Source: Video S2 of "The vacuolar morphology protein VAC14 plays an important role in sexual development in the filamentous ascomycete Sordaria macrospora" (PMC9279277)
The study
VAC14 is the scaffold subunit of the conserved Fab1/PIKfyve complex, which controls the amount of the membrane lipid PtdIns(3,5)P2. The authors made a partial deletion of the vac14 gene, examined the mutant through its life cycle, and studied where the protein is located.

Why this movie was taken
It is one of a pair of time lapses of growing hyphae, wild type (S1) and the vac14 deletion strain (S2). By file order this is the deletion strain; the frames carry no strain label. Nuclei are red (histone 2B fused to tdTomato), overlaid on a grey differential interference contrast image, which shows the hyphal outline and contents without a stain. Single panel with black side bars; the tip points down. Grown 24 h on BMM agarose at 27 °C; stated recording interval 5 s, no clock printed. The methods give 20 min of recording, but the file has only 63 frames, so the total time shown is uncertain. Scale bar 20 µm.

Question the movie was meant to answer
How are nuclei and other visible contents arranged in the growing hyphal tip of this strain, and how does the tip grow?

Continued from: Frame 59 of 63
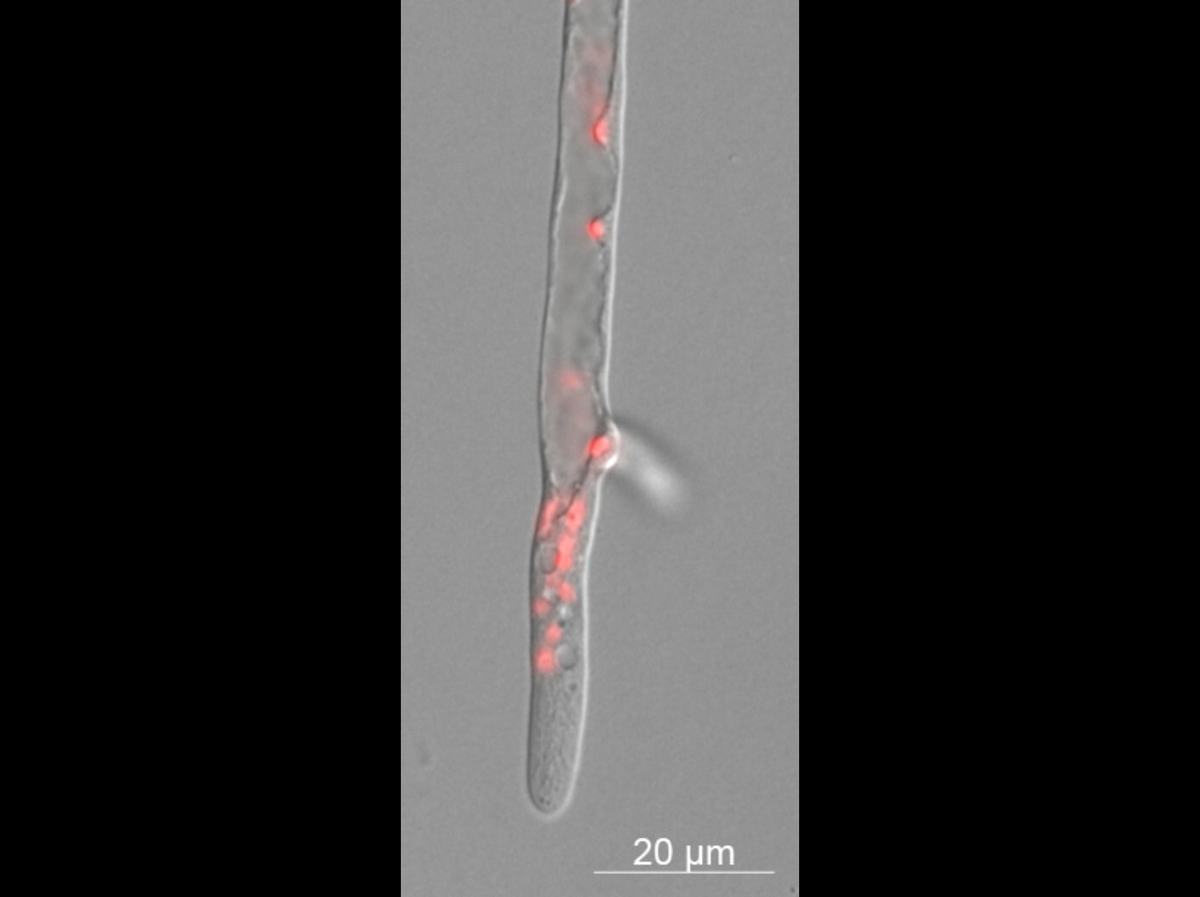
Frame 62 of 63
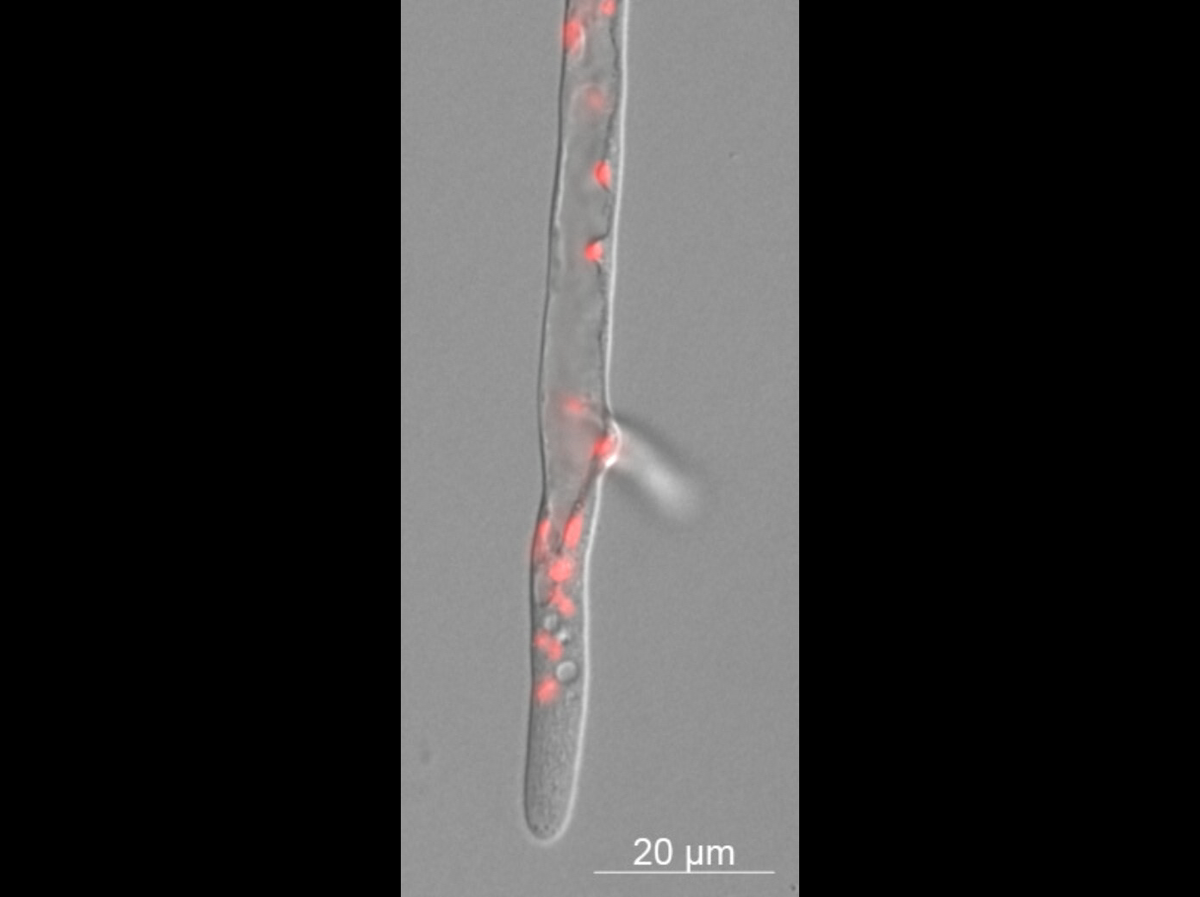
The large smooth compartment now wedges into the crowded nuclei ahead of it. Its front advances roughly 3 µm and tapers between two spindle-shaped nuclei, each moving only about 2 µm, so confinement against the wall probably shapes them; a small rounded body, perhaps the ringed one, is pinched between them. The second vacuole-like body, on the flank opposite the branch, narrows and slides past a rounded nuclear mass, probably two overlapping nuclei.

Nearer the tip, neighbouring nuclei move about 4 and 2 µm and meet. The leader gains slightly over 3 µm while the round body beside it gains under 2, again too unequal for simple bulk flow. The nucleus at the branch mouth does not follow the tipward stream: it moves another 0.5 µm toward the branch, dims as if leaving focus, and the glow in the branch base strengthens steadily. It is therefore probably starting to enter the branch, which itself rises out of the focal plane, though its outline is not seen inside the tube.

Along the compartment, one nucleus steps back about 1 µm before resuming, while the one behind gains nearly 5, suggesting individual motor transport. The apex adds 3 µm and the branch about 1.5, so irregular contents still do not measurably slow growth.

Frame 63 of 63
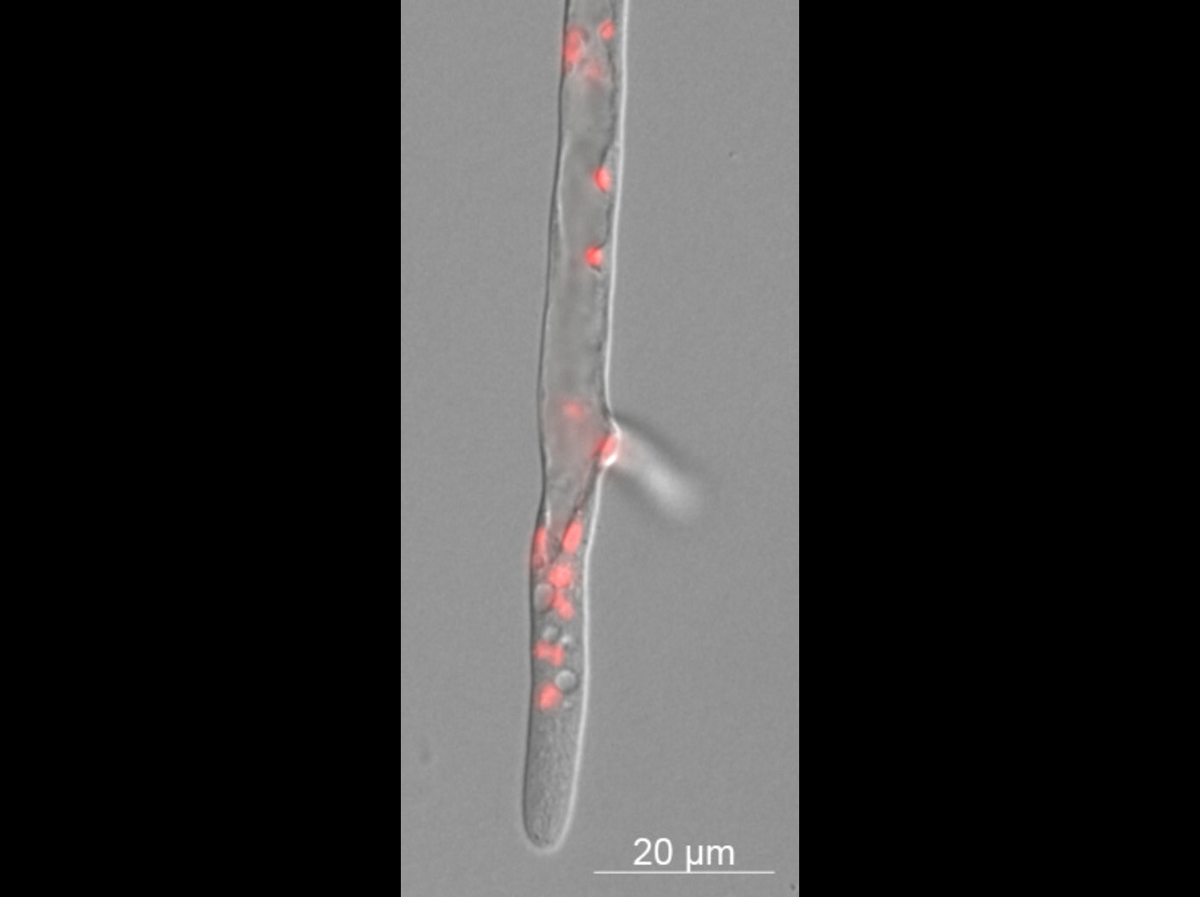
The vacuole-like body on the flank opposite the branch begins to round up once past the tightest crowding. Its rear moves about 1.2 µm but its front only about 0.7 µm, and it widens from roughly 1.5 to 2 µm. Membrane tension or internal pressure probably restores its shape, although a focus change could add to the effect. The narrowing noted earlier is therefore at least partly reversible.

The apex gains another 1 µm, while most nuclei ahead of the compartment move only 0.3 to 0.8 µm. The branch-mouth nucleus edges a further 0.3 µm toward the branch and dims again as the glow in the branch base brightens, so entry remains the likeliest reading. Far back, one nucleus advances over 2 µm while a blurred one seems to jump about 3 µm rearward, though another nucleus may have come into focus instead.

Over the movie, this hypha kept its nucleus-free tip, extended steadily apart from a brief slowing before the shoulder formed, and made a new branch, with no visible mitosis. Attributing its large compartment and uneven nuclear spacing to VAC14 loss requires comparison with wild type.

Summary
The hypha extends at one soft dome, probably through vesicle delivery combined with turgor, while nuclei and organelles follow. The apex advanced about 60 µm over 62 intervals, near 1 µm per frame, after allowing for a small stage drift. This is roughly 11.6 µm/min if the 5 s interval holds, or 3 µm/min if the file spans 20 min. A nucleus-free zone, usually 14 to 18 µm long, persisted throughout.

Nuclei compacted in frames 9–24 (0.7–2 min at 5 s). The apex slowed to about 0.6 µm per frame around frames 15–18, its dome flattened, and a narrower off-centre tip emerged by frame 21, leaving a shoulder. The shoulder crept outward, swelled clearly by frame 36 (3 min) and became a branch about 12 µm long in projection by frame 63 (5 min). A large, smooth, probably vacuolar region moved tipward, crowding the nuclei ahead and passing the branch by frame 59. Nuclei moved unequally, some rearward, so motors probably add to bulk flow. No mitosis was visible. One nucleus edged toward the branch and probably began to enter it at the end.

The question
Nuclei sit in irregular, shifting groups behind a granular, nucleus-free apex (frames 1, 24, 39). Farther back they lie singly along a long smooth compartment, and crowd ahead of it (frames 51, 63). Round vacuole-like bodies lie among the nuclei and beside the leaders. The tip stays polarised and grows steadily except for the brief slowing before reshaping (frames 15–24), and branching (frames 36–63) does not slow it. The movie therefore answers the descriptive question clearly for this one hypha. It answers only partly for the strain: identity rests on file order, the interval is uncertain, and the compartment has no vacuole marker. The companion movie, wild type by file order, gives a partial comparison. That hypha also keeps a nucleus-free tip (about 17 to 22 µm) and branches from a swelling left on the flank, so neither feature is specific to this strain. It advances about 2.5 µm per frame, its branch is filled with nuclei, and no large smooth compartment is visible. One hypha of each cannot show that VAC14 loss causes these differences.

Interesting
First, the branch arose from the flank of the flattened dome, about 3 to 5 µm behind the apex when the new tip emerged (frames 19–21). It may come from a split or left-behind part of the apical growth machinery rather than a new subapical site. The slowing fits: Neurospora extends more slowly when branching at the apex on agar [PMC6613077]. The origin is clear; the mechanism is a guess. Imaging Spitzenkörper, polarisome and exocyst markers would test it.

Second, the smooth region looked about 25 µm long at frame 39, but by frame 51 it reached the rear edge of the view, at least 45 µm. It may lengthen, fuse with others, or have had a misread rear boundary. In Neurospora, large spherical vacuoles rarely occur in the tip region, where tubular vacuoles and prevacuolar compartments of 1 to 3 µm are typical [PMC10124863]. I am moderately sure it is vacuolar and unsure that it grew. A vacuolar membrane marker with z-stacks, compared with wild type and a complemented strain, would settle both points.

Third, a nucleus at the branch mouth escaped the tipward stream and shifted about 1 µm toward the branch while nuclear glow grew in the branch base (frames 57–63), and another far back reversed and then ran tipward (frames 39–48). Unequal motion is clear; entry into the branch and motor transport are only probable. Z-stacks would show entry. Labelling microtubules, and depolymerising them or inhibiting dynein, would separate motor transport from sheltering and local flow.

